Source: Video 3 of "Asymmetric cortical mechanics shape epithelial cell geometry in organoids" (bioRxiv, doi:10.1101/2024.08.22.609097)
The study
The authors grow MDCK II (dog kidney epithelial) cells in Matrigel as cysts, a single layer of cells around a fluid-filled lumen. They measure actin and myosin at the apical (lumen-facing), basal (outer, matrix-facing) and lateral (cell-cell) sides of cells, and use the measurements to calibrate simulations of cell shape.

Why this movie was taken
It belongs to a set of laser ablation experiments on the apical, basal and lateral cortices; this one shows apical cuts. A pulsed 800 nm laser ablates the cortex in live 5-day-old cysts. Grey is actin-GFP, reporting actin. Three panels are stacked vertically, apparently three representative examples; each shows part of a cyst in section. No drug treatment is mentioned. The printed clock runs from 0 to 9360 ms, about 240 ms per frame over 40 frames. Scale bar 5 µm. The cut sites are not marked, and whether 0 ms is just before or just after the cut is not stated.

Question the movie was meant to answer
How does the apical cortex respond to a local laser cut, and how fast, as a readout of its mechanical state?

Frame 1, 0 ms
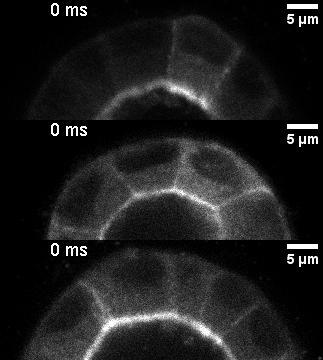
Each panel shows part of an MDCK cyst, a single layer of polarised cells enclosing a fluid-filled lumen. The cells face the lumen apically, adhere along lateral walls and rest basally on Matrigel; the dark ovals within them are probably nuclei, which exclude much of the actin-GFP. Actin-GFP is concentrated in a nearly continuous apical belt, with weaker lateral and basal signal. That belt probably combines cortical actin, microvillar actin and the junctional actin where neighbours meet, which this section cannot separate. Some cells are brighter throughout, probably because they express more actin-GFP, so brightness is best compared between surfaces of the same cell.

In other epithelia, myosin II pulls on crosslinked actin to put the cortex under tension, while lumen pressure can stretch the apical surface. Abundant actin alone does not prove high tension, hence the cut: a tensed cortex should recoil, at a speed set by tension relative to viscous drag.

At 0 ms the apical belts show no clear gap, so the cortex looks mechanically connected. In the middle cyst, the apical faces run fairly straight between corners at the lateral walls, consistent with forces balancing at those junctions. Whether the laser has already fired cannot be told.

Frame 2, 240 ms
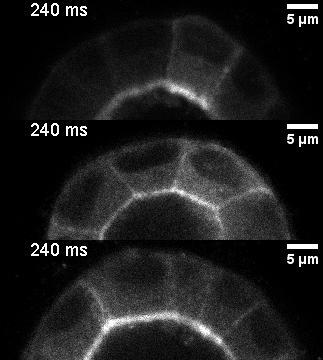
The apical cortex stays mechanically connected and at rest in all three cysts. The actin belts remain continuous, the corners where lateral walls meet the lumen hold their positions, and the lumen outline keeps its shape, so forces along the apical surface still appear balanced over this quarter second. Belt, cytoplasm and lateral walls all dim together by about 4 to 5%. A loss shared by every actin pool is better explained by GFP fading under the imaging light than by disassembly of cortical actin. Actin turnover, which in other cells takes seconds to tens of seconds, would hardly show this soon.

Cut cortex under tension typically starts to retract within a fraction of a second in other epithelia, so the simplest reading is that the laser has not yet fired and this is a pre-cut baseline. A cut already made in a slack or heavily damped cortex, or one outside this optical section, cannot be excluded. Either way, the still corners give a reference against which any later recoil can be judged.

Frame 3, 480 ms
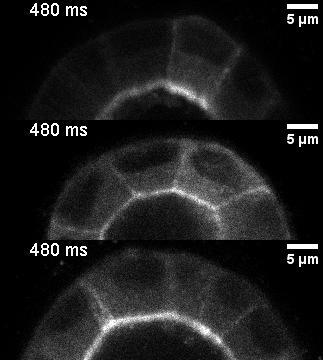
The apical cortex still shows no response in any of the three cysts: the actin belts stay continuous, the corners where lateral walls meet the lumen hold their places, and the apical faces keep their shape. The belts and the rest of the cells dim together by a further 3 to 4%, so the fading is still general and no stretch of cortex is losing actin ahead of its surroundings.

Nearly half a second of stillness strengthens the pre-cut baseline reading. A cut through tensed cortex would probably have opened a gap or shifted a neighbouring corner by now, although a slack or strongly damped cortex could still hide one. The stillness also shows that any movement of the cells or lumen over this time is too small to see here, so a later displacement of the corners could be attributed to the cut with more confidence. It does not measure tension, because a balanced cortex looks the same whether it is taut or relaxed.

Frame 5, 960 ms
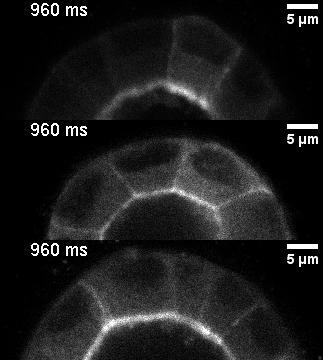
The apical cortex remains intact and in force balance in all three cysts through 960 ms. The actin-GFP belts show no lasting gap, the corners where lateral walls meet the lumen stay in register, and the apical faces neither bulge nor slacken. Brief changes in how crisp some lateral walls look do not go with any movement of the cells.

Almost a second without recoil makes an early, effective cut through tensed cortex less likely still, so this is probably still the pre-cut baseline. The stillness also suggests that neither myosin-driven contraction nor lumen pressure is reshaping these cells noticeably over a second. Either could still be generating large forces, provided they balance, so the resting tension of the cortex remains unknown.

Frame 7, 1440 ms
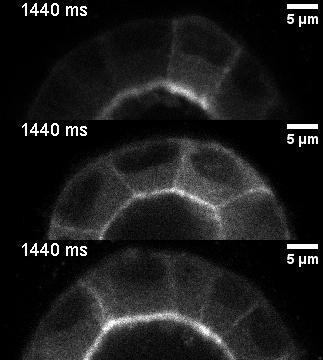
The apical cortex did not visibly change between 960 and 1440 ms. In all three cysts the actin-GFP belt stays continuous, the corners between neighbouring cells hold their places along the lumen, and the lateral walls meeting them do not shift or bend, so the forces at those corners still appear balanced. Small changes in the crispness of the walls and the graininess of the cytoplasm stay within frame-to-frame flicker.

The belt also neither brightens nor thins steadily, so there is no sign yet of actin being lost at a cut or recruited to repair one. A pre-cut baseline remains the simplest reading. But with no cut marked, continued stillness would fit equally well with a cut that released little tension, or with one held in place by the surrounding cortex and neighbouring cells. Only a recognisable cut would separate these.

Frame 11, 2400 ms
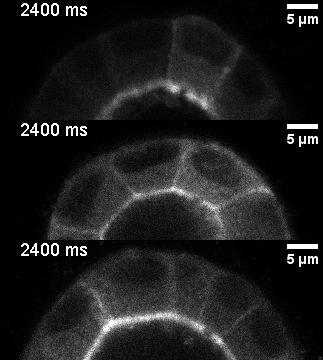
The laser has now cut the apical cortex in all three cysts. Actin-GFP is still continuous at 2160 ms, but by 2400 ms each belt has a gap, about 1.5 to 1.9 µm wide at half depth with a darker core of about 1 µm, within one cell's apical face and away from its lateral walls. Belt signal there falls to roughly the level of the nearby cytoplasm. Actin turnover would not open a gap this fast at the same moment in three cysts, so this is laser damage, and the stillness through 2160 ms was indeed the pre-cut baseline. All cells also brighten by about 5 to 8%. Because GFP can recover from a reversible dark state over seconds without light (PMC4169462), scanning probably paused for the cut, and the true delay may exceed the printed 240 ms.

The corners beside the cut separate by roughly 0.1 µm in the middle cyst, slightly less in the lower and not measurably in the upper. The belt outside each gap keeps its earlier pattern and does not brighten at the rims. The cortex therefore barely retracted: actin was mostly destroyed or bleached in place rather than pulled aside. Little released tension, resistance from surrounding cortex and junctions, or bleaching without severing could all explain this.

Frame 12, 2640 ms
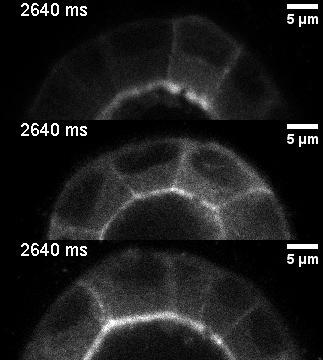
The cut apical cortex has not sprung further apart in the 240 ms since the gaps appeared. In all three cysts the break in the actin-GFP belt stays open at about 1.4 to 1.8 µm at half depth, with any widening within noise, and the corners on either side keep the positions they held at 2400 ms. The cells fade slightly together again, as they did when recording began, so this is not actin loss.

Large, rapid recoil is therefore not under way between these frames. Three explanations remain: a very short recoil, of the order of 0.1 µm, was complete by 2400 ms; the released tension was small; or attachments to the membrane and remaining cortex are making retraction slow. Bleaching without severing would also leave still edges.

The lumen neither collapses nor bulges at the gap, so there is no sign of rapid loss of lumen fluid; the membrane and the cortex outside this section probably still bear the load. The gaps have not begun to fill, so actin repair is not yet detectable.

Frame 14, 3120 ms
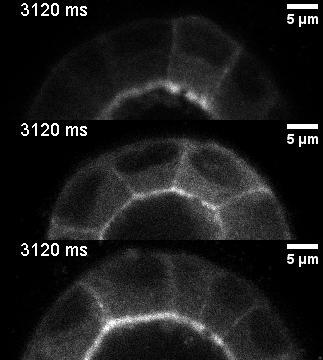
The cut apical cortex remains locally open but mechanically steady, now 720 to 960 ms after the laser fired by the printed clock. In all three cysts the break in the actin-GFP belt persists with unchanged depth. Its width stays the same to within about 0.15 µm, and the flanking corners and lateral walls hold their places.

Slow retraction below roughly 0.2 µm per second could still be hidden. Faster sustained recoil is not occurring, so either a very short retraction ended before 2400 ms or the force released is small relative to the surrounding resistance.

The persistent gap suggests that the belt lost fluorescent filamentous actin, because freely diffusing actin-GFP would probably refill a spot this small within a second. It does not separate severed filaments from bleached ones. Repair is not visible either: actin has not accumulated at the edges or bridged the break.

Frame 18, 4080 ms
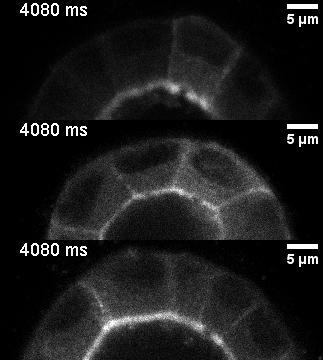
The cut apical cortex has held steady for another second, and the breaks in the actin-GFP belts are now about 1.7 to 1.9 s old by the clock. In all three cysts the gap stays open at about 1.5 to 1.9 µm at half depth, its edges shift by no more than the flicker between frames, and the flanking corners and lateral walls stay in place.

Any widening since 2400 ms is at most about 0.2 µm, which lowers the limit on hidden slow retraction to roughly 0.1 µm per second. A slow, drag-limited recoil is therefore less likely. What remains is a very short recoil finished before 2400 ms, little released tension, or bleaching without severing.

The edges have not gained actin, and the gaps have not filled. That is not surprising: in other cells, cortical actin usually takes seconds to tens of seconds to rebuild, so filament repair and recovery from bleaching could both still lie ahead.

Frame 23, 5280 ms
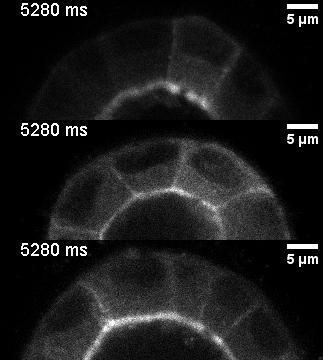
The cut apical cortex stays open in all three cysts, about 2.9 to 3.1 s after the laser fired. In the upper and lower cysts the core of the gap still holds only a little over a third of the belt's pre-cut signal, as it did just after the cut. In the middle cyst it holds a little over half, and any gain is a few percent, close to flicker. The middle gap looks shallower mainly because its belt was not much brighter than the surrounding cytoplasm to begin with, so cytoplasmic actin-GFP sets a high floor; it does not show that new cortex has bridged the cut.

The flanking corners and cut edges hold their places, so neither delayed recoil nor active closure is visible. Three seconds without clear refilling means that the lost signal belonged to actin that exchanges slowly, such as stable cortical or microvillar filaments. Severed filaments awaiting rebuilding and bleached filaments awaiting subunit exchange would both look like this.

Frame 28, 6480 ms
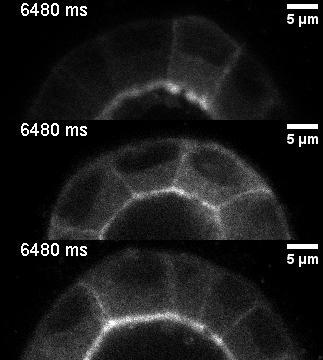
The cut apical cortex remains open in all three cysts, about 4.1 to 4.3 s after the laser fired, with only the first hint of refilling. In the middle cyst the core of the break regains somewhat under a tenth of the actin-GFP signal it lost, so the belt is still visibly interrupted. In the upper and lower cysts the gain is only a few percent of the loss, near the limit of detection.

The cut edges and flanking corners keep their spacing, which argues against closure by a contracting actomyosin ring, at least so far. What little returns does so in place, probably by filament assembly from cytoplasmic actin or by exchange of bleached subunits. No actin has built up beyond the original belt, so a strong wound response is not evident, and delayed recoil is still absent.

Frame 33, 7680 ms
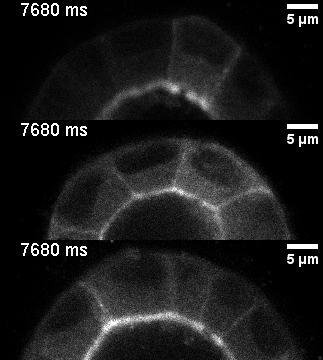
The cut apical cortex refills very slowly and without moving, now about 5.3 to 5.5 s after the laser fired. The trend is clearest in the middle cyst, where the core of the break has regained roughly a tenth to an eighth of the actin-GFP it lost. The upper and lower cysts have regained only about 4%, and all three breaks remain recognisable.

The flanking corners and cut edges keep their spacing, so the breaks are filling in place rather than being drawn shut. Partial recovery over several seconds fits filament turnover or local assembly, probably fed by the cytoplasmic actin pool, better than simple diffusion of free actin-GFP, which should be faster. It still cannot show whether the pulse severed the cortex or mainly bleached it. With no late recoil, the cut has left the cells' shapes and the lumen outline essentially unchanged.

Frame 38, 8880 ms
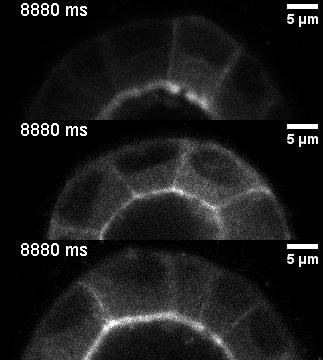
The cut apical cortex changed very little over this interval, and it is now 6.5 to 6.7 s since the laser fired. All three breaks in the actin-GFP belt are still open. The middle one continues its slow gain, while any change in the upper and lower ones is within a few percent.

The breaks have now outlasted any plausible diffusion of free actin-GFP, so the missing actin must be replaced by filament assembly or subunit exchange taking longer than about 6 s. The corners and cut edges have kept their spacing to within about 0.2 µm since 2400 ms, which limits sustained widening to below about 0.03 µm per second. Any tension released was therefore small, spent in a very short recoil before 2400 ms, or carried by the surrounding cortex, unless the pulse mainly bleached the belt.

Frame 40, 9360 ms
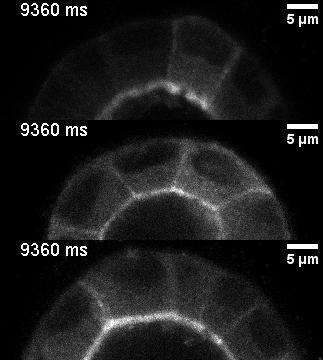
The cut apical cortex did not visibly change in the last half second, and the recording ends 7.0 to 7.2 s after the laser fired by the clock. All three breaks in the actin-GFP belt are still recognisable: by the last second or so the middle one has regained about a sixth of the signal it lost and the upper and lower ones only about 4 to 7%, and the flanking corners hold their places.

Overall, the apical cortex responded with a local loss of actin signal between two consecutive frames, a displacement of neighbouring corners of at most about 0.15 µm, no resolvable widening afterwards, and very slow refilling in place. If the pulse severed the cortex, this suggests that it released little tension or that the surrounding cortex and junctions resisted retraction. In this study's photobleaching movie, an apical bleach without ablation likewise regains only about a sixth of its loss in 7 s, so a lasting, motionless gap cannot by itself prove severing. Low apical tension is therefore plausible but not proven; a membrane-integrity dye or faster imaging would help decide.

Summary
In these MDCK cysts, a single cell layer surrounds a lumen and carries an actin-rich belt along its apical side. Such a cortex can bear myosin-driven tension and load from lumen pressure, balanced at the corners where lateral walls meet the lumen. From 0 to 2160 ms the belts were continuous and the corners still, while all cells dimmed together through GFP fading. Between 2160 and 2400 ms the laser opened a gap in the actin-GFP belt of each cyst, about 1.5 to 1.9 µm wide at half depth. Neighbouring corners separated by at most about 0.15 µm in that step. The gaps then showed no resolvable widening, and corners, lateral walls and lumen outline held their places until 9360 ms.

All three gaps stayed open. Over 7 s the middle one regained about a sixth of its lost signal and the upper and lower ones about 4 to 7%, in place, probably through filament assembly or subunit exchange. The belt beside the gaps neither moved appreciably nor brightened, so the missing actin was destroyed or bleached where it lay rather than pulled aside. This fits low released tension, strong resistance from surrounding cortex and junctions, or bleaching with little severing.

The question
Largely, but not completely. The apical cortex lost actin signal locally between the 2160 and 2400 ms frames, and almost no recoil followed. Comparing 960 with 3120 ms shows the gaps between nearly unmoved corners. Frames from 2400 to 4080 ms limit further widening to about 0.1 µm per second, and those to 9360 ms to about 0.03 µm per second. Recoil before 2400 ms is limited by the corners and by the unchanged belt pattern to roughly 0.1 µm, although its speed is unknown because imaging probably paused during the cut. The study's basal ablation movie shows what a response looks like: three basal gaps start at about 1.6 to 2.1 µm and widen by a further 0.5 to 0.9 µm over the next 7 s. The apical cortex thus releases visibly less movement than the basal one, which favours lower apical tension if drag is similar. Severing is still not separated from bleaching here.

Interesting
1. Refilling is slow everywhere: about a sixth of the loss in the middle cyst and 4 to 7% in the others. An apical bleach in the study's photobleaching movie also regains about a sixth in 7 s. The middle cut may be mostly bleached cortex and the others more fully severed, or cytoplasmic signal may simply contribute more in the middle. The difference is measurable, its cause is a guess. Bleaching at graded power, with a membrane-integrity dye, would test it.

2. The middle cyst's apical faces run nearly straight between corners pointing toward the lateral walls. Lateral walls may therefore pull against some apical tension, with little pressure difference across the apical face. The shape is clear, the mechanics moderately uncertain. Cutting a lateral wall and tracking its corner, or puncturing the lumen, would test this.

3. The corners of the cut cell in the middle cyst separate by roughly 0.1 µm at the cut and stay there, with a smaller step in the lower cyst and none in the upper. This could be a real but very small, fast recoil of a weakly tensed cortex, or a slight shift during the pause for ablation. I am unsure. Faster imaging with a myosin marker, with and without blebbistatin, would help.

